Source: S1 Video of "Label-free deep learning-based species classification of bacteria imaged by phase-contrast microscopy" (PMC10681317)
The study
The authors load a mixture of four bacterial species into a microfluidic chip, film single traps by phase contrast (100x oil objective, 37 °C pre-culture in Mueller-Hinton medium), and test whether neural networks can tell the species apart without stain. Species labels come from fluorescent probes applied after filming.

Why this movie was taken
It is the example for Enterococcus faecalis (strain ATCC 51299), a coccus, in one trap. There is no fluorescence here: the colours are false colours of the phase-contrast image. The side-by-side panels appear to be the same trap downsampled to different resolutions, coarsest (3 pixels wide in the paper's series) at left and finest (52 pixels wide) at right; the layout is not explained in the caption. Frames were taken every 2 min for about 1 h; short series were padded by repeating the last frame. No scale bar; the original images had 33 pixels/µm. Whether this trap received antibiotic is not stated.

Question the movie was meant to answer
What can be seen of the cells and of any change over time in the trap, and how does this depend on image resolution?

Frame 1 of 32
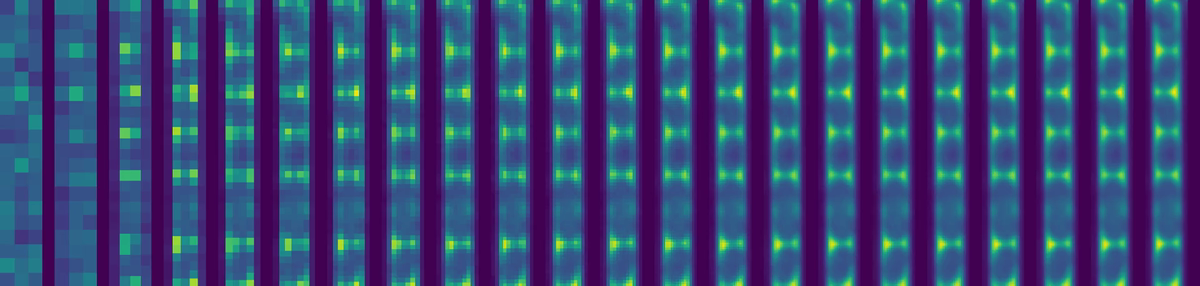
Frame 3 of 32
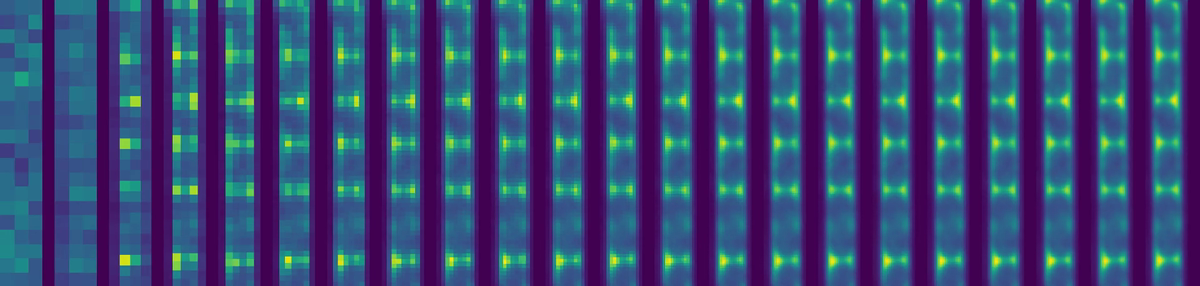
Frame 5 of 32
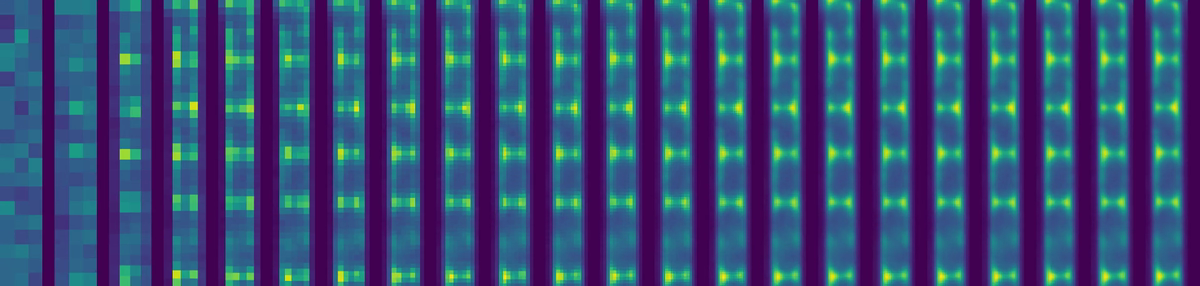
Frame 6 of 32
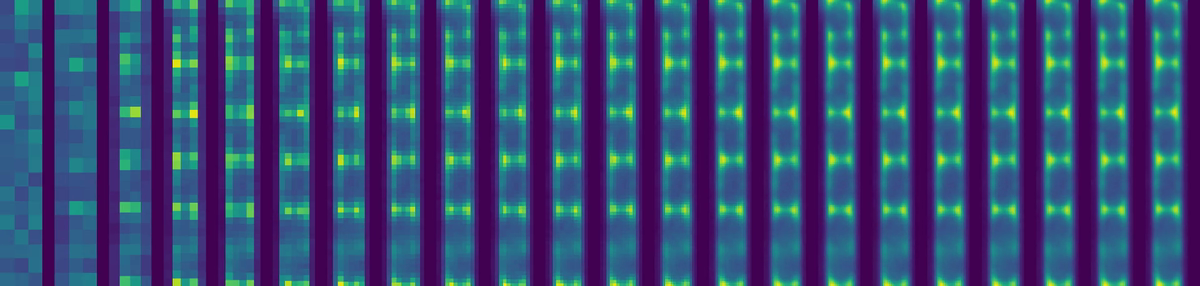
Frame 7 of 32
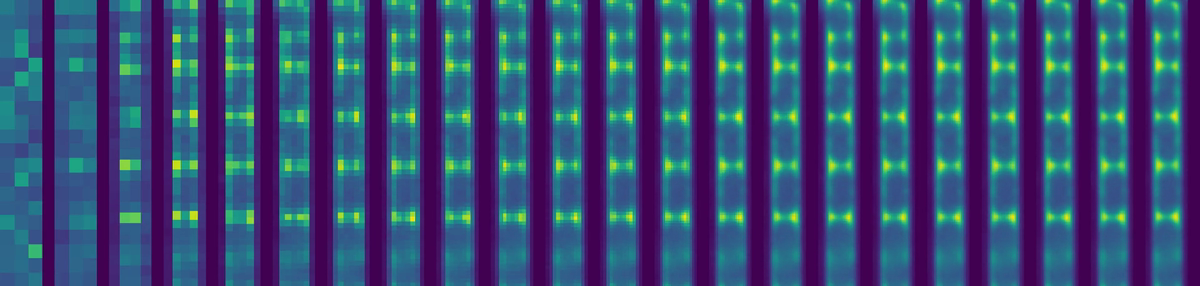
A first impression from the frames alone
A long, slow-growing cell with a stalled midcell mark sits among fast-growing neighbours. Seen: this cell is about 1.7 times longer than its neighbours. Over the first 8 min it gains only about 4-5%, while the short cell just above gains about 15%. Its faint, diffuse midcell mark hardly changes while visible, although the top cell's mark goes from faint to strong by frame 8. Its interior also looks slightly lighter than that of the short bodies. Inference: it may be a division-delayed or stressed E. faecalis cell, a persister-like slow grower, or two sisters joined by a closed but unsplit septum. A more provocative option is a rod of another species: the chip was loaded with a mixture, and length, weak constriction and different contrast would fit. That would mean a single species label for the trap hides a mixed file. Nothing here identifies the species of this one cell.

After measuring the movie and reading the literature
An odd, blunt, long cell among dividing cocci
One of 13 cell bodies followed in a trap labelled Enterococcus faecalis is blunter and less pinched than all the others and for about 8 minutes grows at half its neighbours' rate, but part of it then seems to catch up, and the film cannot show whether it is an E. faecalis cell late to divide, two overlapping cells, or another species.

No probe image of this cell exists here and its division was not seen, so its identity is untested. What is seen follows.

In frame 1 the body between the fourth and fifth bright junctions is 68 px long; the three above it are 40-43 px. The first reader called it long, slow and stalled, and raised a hidden second species. Part of that holds.

The firmest difference is outline. Cocci leave bright gaps at the channel wall; this cell nearly fills the channel. At the widest point its side contrast is 3.2-5.8, and none of 12 other bodies (127 body-frames) falls below 12.9, including bodies at the same rows and the one directly below it. Adjacent cocci in the same frames differ too, through frame 12. These bodies are one stack in one trap, so this is one odd cell, not a class. Its waist is also shallow: 24-25 against 52-77 in bodies of similar length, though short bodies overlap that value.

The slow growth is real over frames 1-5: 7.3%, the slowest of four bodies, against 14-17%. Length is not the cause, as neighbours at similar lengths later gain 11-19% over 4-8 min. It may be brief. Over frames 5-8 the upper half gains about 10%, like its neighbours (5.9-10.6%), but it gains only 2% over frames 8-10, near the edge of view. The mid mark is diffuse, so both are approximate.

Two parts weaken. The mark's flat prominence is not unique, since an ordinary neighbour's mark also holds in frames 9-13 before it sharpens. The lighter interior is confined to the mid band.

Three readings survive. A plump E. faecalis pair late in septation is most likely (about 45%): brightness is coccal and weak paired notches are present. Two cocci overlapping in depth (25%) would explain 34 px halves. A rod of another species (25%) would explain the outline, which overlaps K. pneumoniae, but not the coccal brightness or the slow growth, since two of two rods in S3 Video gain about 15% in the same time.

The paper does not mention this cell. It does say that several species may share a trap at the start, with one pushed out before staining, and S2 Fig shows cocci with rods. Its 2025 follow-up describes discarded mixed traps and relabelling. A confirmed rod would be one more instance of a stated limitation; a late diplococcus would be ordinary ovococcus biology. The uncropped trap would show whether and how the cell divides.

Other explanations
1) Two cocci overlapping or meeting at a tilted interface in depth (about 25%). For: each half is 34 px, shorter than the 40-43 px single bodies; the mark is broad (FWHM 16-18 px against 12-17 in the other E. faecalis bodies, so only slightly); sliding could mimic slow growth. Against: mark steady and central for 8 frames, outer junctions sharp, little depth to overlap in (traps 1.25 x 1.25 µm). Not testable in one focal plane.
2) A rod of another species (about 25%). For: blunt outline overlapping K. pneumoniae (mid contrast 4-44, quarter-body 0.6-18) and outside 12 of 12 other bodies; mixed loading; S2 Fig shows cocci and rods in one trap, and the paper says a species can be pushed out before staining. Against: quarter-body brightness is coccal (70-72, against 85-113 in K. pneumoniae; scales may differ between movies); waist contrast is above length-matched K. pneumoniae (4.9-21.6); 2 of 2 rods there grow about 15% in 8 min; it sits between cocci. E. coli and P. aeruginosa growth and outline not measured.
3) Persister or lasting slow growth (about 3%): no drug information; upper-half growth in frames 5-8 speaks against it, frames 8-10 weakly for it.
4) Display or tracking artefact (about 2%): 10 panels agree; same-frame and same-row bodies differ.

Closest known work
Nearest: PMC10681317 (opened), the source itself: mixed traps, pushed-out species, cocci with rods in S2 Fig. Left as new: one measured, unidentified odd cell in its E. faecalis example video. PMC12416834 (passages read): seven-species follow-up; discards multi-species traps, reports dim probes and relabelled traps; traps, not cells. PMC9584937 (passages read): same strain and 1.25 x 1.25 x 50 µm traps, per-species growth; no single odd cell in the passages read. PMC5542707 (passages read): E. faecalis normally forms diplococci and chains of 2-4, separated by AtlA; no growth tracking in the passages read. PMC5965867 (passages read): Lactococcus lactis elongates before constriction and can uncouple elongation from division; a parallel in another genus.

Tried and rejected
Lasting slow growth: not supported (frames 5-8), though frames 8-10 are slow. Length as cause of slow growth: rejected. Stalled mark as unique: rejected, a neighbour plateaus in frames 9-13. Globally lighter interior: not supported. Row or field position as cause of the outline: rejected. An earlier quarter-body comparison sampled short bodies nearer their poles; it was replaced by a widest-point test that gave the same answer. Low waist contrast alone is not unique, since short bodies overlap it. E. coli and P. aeruginosa growth not measured reliably. First tracking script failed, replaced. Pixel size in the movie is uncertain, so lengths are in movie pixels.

